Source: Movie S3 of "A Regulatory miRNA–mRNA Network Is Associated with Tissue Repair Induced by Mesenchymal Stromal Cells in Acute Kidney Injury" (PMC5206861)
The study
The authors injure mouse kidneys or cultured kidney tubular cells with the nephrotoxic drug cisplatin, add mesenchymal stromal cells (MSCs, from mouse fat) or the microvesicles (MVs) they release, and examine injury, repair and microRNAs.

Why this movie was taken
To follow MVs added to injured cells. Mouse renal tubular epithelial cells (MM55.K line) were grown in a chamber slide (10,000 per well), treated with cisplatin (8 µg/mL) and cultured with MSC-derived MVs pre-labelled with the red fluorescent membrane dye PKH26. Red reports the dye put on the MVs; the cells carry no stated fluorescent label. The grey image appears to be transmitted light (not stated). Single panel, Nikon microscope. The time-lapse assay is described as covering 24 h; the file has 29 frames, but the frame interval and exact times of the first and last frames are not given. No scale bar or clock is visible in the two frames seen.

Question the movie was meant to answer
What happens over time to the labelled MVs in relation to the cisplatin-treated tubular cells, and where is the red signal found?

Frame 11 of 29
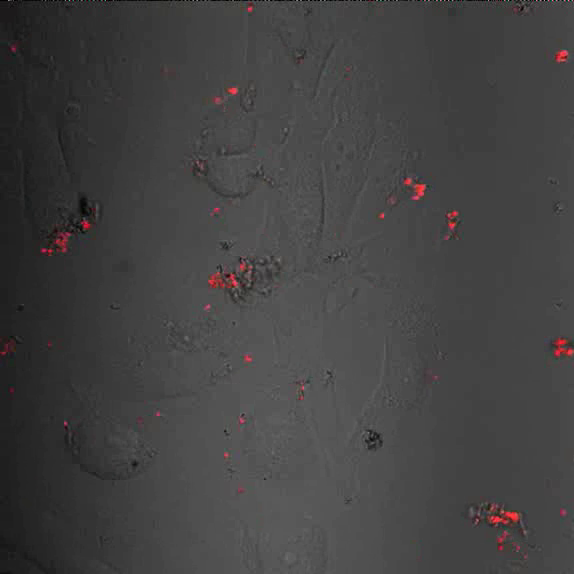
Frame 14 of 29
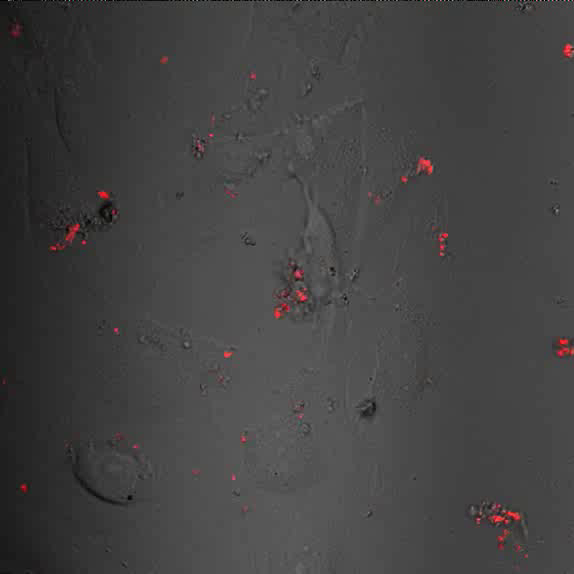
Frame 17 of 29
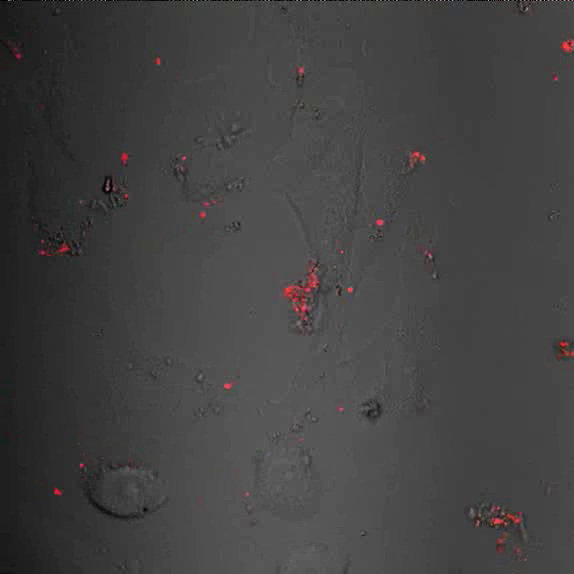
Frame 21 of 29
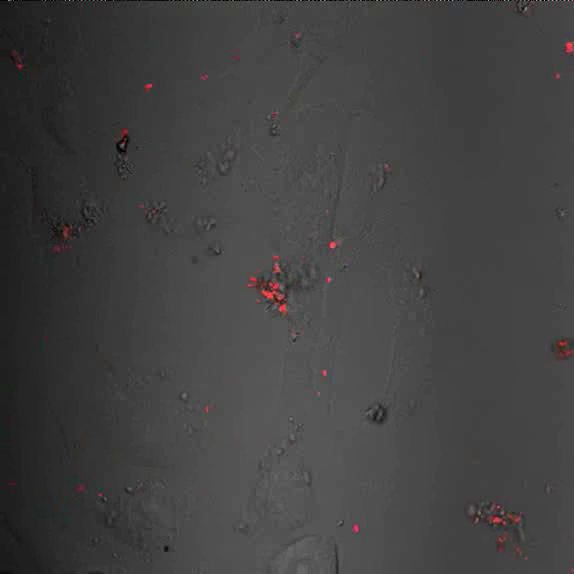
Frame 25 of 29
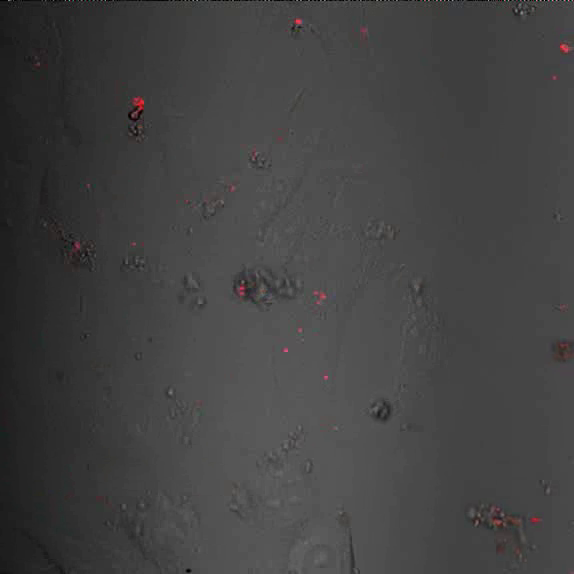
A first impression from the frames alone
Dye spots leave a clump and follow one long, possibly continuous path along the central cell. The frames show a PKH26-positive spot separating from the upper right clump by about frames 13-15, moving step by step toward the central cell's border, appearing as one or two spots at frames 16-22, and losing its dark companion by about frame 21. Spots then occur farther along the same side at frames 24-27, after the field-wide dim phase. If these are the same objects, they are among the longest directed dye tracks in the movie, and dye is parting from the particulate body. I infer either surface flow carrying a dye-rich fragment or movement in an endosome. The notes treat the parts separately and call the late spots transient.

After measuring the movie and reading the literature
One dye spot drifts near a moving cell edge
One small red-dyed spot near an injured kidney cell drifts in one direction over about eight frames while the cell edge shifts the same way, but the movie cannot show that the later spots are the same particle, that it came from the clump, or that it is inside the cell.

What this movie cannot settle comes first. It has no depth, no membrane or endosome marker and no clock, so whether the dye is on or in the cell, and what moves it, is untested. The runnable substitute, matching cell texture around the spot, passed its injected-shift control but was no clearer at the spot than between unrelated frames.

What is seen is one red PKH26 spot beside one cell edge. From frame 15 to 22 it moves left and down in steps of 9-23 px, 71 px net on an 86 px path to frame 21. A chain through frames 14-25 appeared in none of 1000 shuffles or 1000 random placements when links up to 25 px were allowed, but at 20 px the support is borderline and at 15 px there is none. Stage drift is too small to explain it.

The rest of the claimed path is weak. The link to the clump is a 32 px jump with a nearer competitor, and automatic tracking joins the path to the other spot instead. Two spots at frame 16 become one at frame 17. At frame 23 the red falls by about 95%, and a differently shaped cluster follows. Among 29 automatic tracks this ranks second in net distance, but it is not one of the two that are both long and straight.

The spot does not run along a fixed edge. The edge retreats 24 px left while the spot moves 58 px, and the gap closes to zero. Their leftward steps correlate (r=0.75, p=0.042, six steps of one spot). I put about 50% on partial carriage by the shifting cell plus additional movement to its edge. Against it, over half the leftward travel is unexplained by the edge, and the upper-right body stopped moving left after frame 19.

The dark companion does fade, from about 10 to 3 in contrast, while other bodies hold steady. Focus, break-up or compression could cause that, and it began beside the other spot, so parting of dye from an intact particle is not shown.

The paper already displays this spot: Figure 6E is frame 17, and one of three arrows marks it as incorporated, without a track. Figures S2 and S4 and the graphical abstract do not show the time-lapse. Directed vesicle motion, engulfment of deposits by moving cells and surface transport are published. MVs were kept in BSA-containing buffer, and PKH26 with protein can form vesicle-free particles, so the spot's identity is open. What remains is one short track, ordinary in kind, and a caution about an arrowed example. Other movies are captioned as animal movement, so repetition is untestable.

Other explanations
Likelihoods are judgements and overlap where causes can act together.
1) Endosome or lysosome carrying dye inward: about 20%. For: inward direction; red kept to frame 22. Against: no direct evidence of internalisation. Not excluded.
2) Unrelated spots along the route: frames 15-22 about 15% (chain test for, but only with links of 20 px or more); origin from the clump, frames 13-15, about 60% (tracker begins on the other spot); frames 23-27 about 60%.
3) Surface transport by actin flow, as for virus on protrusions (PMC2518865): about 20%; direction fits, sampling cannot test it.
4) Fluid convection of a loose particle: about 10%; slow stepwise advance over 8 frames argues against.
5) Stage drift: rejected.
6) Dye parting from the particle: cannot tell. For the tracked spot the dark body fades while red stays; focus, break-up or lossy coding would do the same. Elsewhere the upper-right dark body outlives its red, which also fits dimming or bleaching: field red falls from about 197,000 (frame 14) to 39,000 (frame 23).
7) PKH26-protein aggregates without vesicles: not excluded. MVs were resuspended in PBS with 0.1% BSA; PKH26 quenched with protein forms EV-free dye particles that cells take up (PMC12087298). When dye was added relative to BSA is not stated in the passages read. MVs measured about 125 nm (Figure S2a), so bodies visible here are aggregates, as the paper says.

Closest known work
NEAREST: PMC5206861 (source, opened): the same spot arrowed in Figure 6E as an incorporated MV. Left as new: only its course over frames 15-22, n=1.
PMC10100414 (opened): 3D single-EV tracking in HeLa; one trajectory shows directed motion (0.229 µm/s) at membrane passage. Same: directed EV movement at a cell. Differs: single vesicles, 3D, fast sampling, membrane label.
PMC7190671 (opened): migrating cells touch, move toward and engulf exosome deposits, then acidify them. Same: deposit and moving cell meet. Differs: genetic reporter, 58 events quantified. It cites Heusermann 2016 on filopodial entry (not opened).
PMC2518865 (opened): virus drawn from periphery to cell body by actin retrograde flow. Same: direction. Differs: cargo, timescale.
PMC12087298 (opened) and PMC5699187 (opened): PKH26 particles or lipophilic dye can reach cells without EVs.
PMC3303802 (opened): cites MSC-MV internalisation in tubular cells by CD44 and CD29; no tracks in passages read.
PMC11903687 (abstract only): individual sEV tracking and internalisation.

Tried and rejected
Stage drift: rejected. Random linking: rejected with links of 25 px, borderline at 20 px, not at 15 px. Mutual-nearest tracker: at 20 px stopped at frame 17; at 25 px frames 13-22, starting on the non-clump spot. Local texture flow: positive control passed, negative control 0.35, result at the spot undecided. Red/grey offset: differs in sign between clumps, so no single misregistration; centroids crude. Automatic companion and border peaks in a check jumped between objects; constrained versions in a check used. The a check companion positions and border search windows were set by hand, so they carry observer choice.

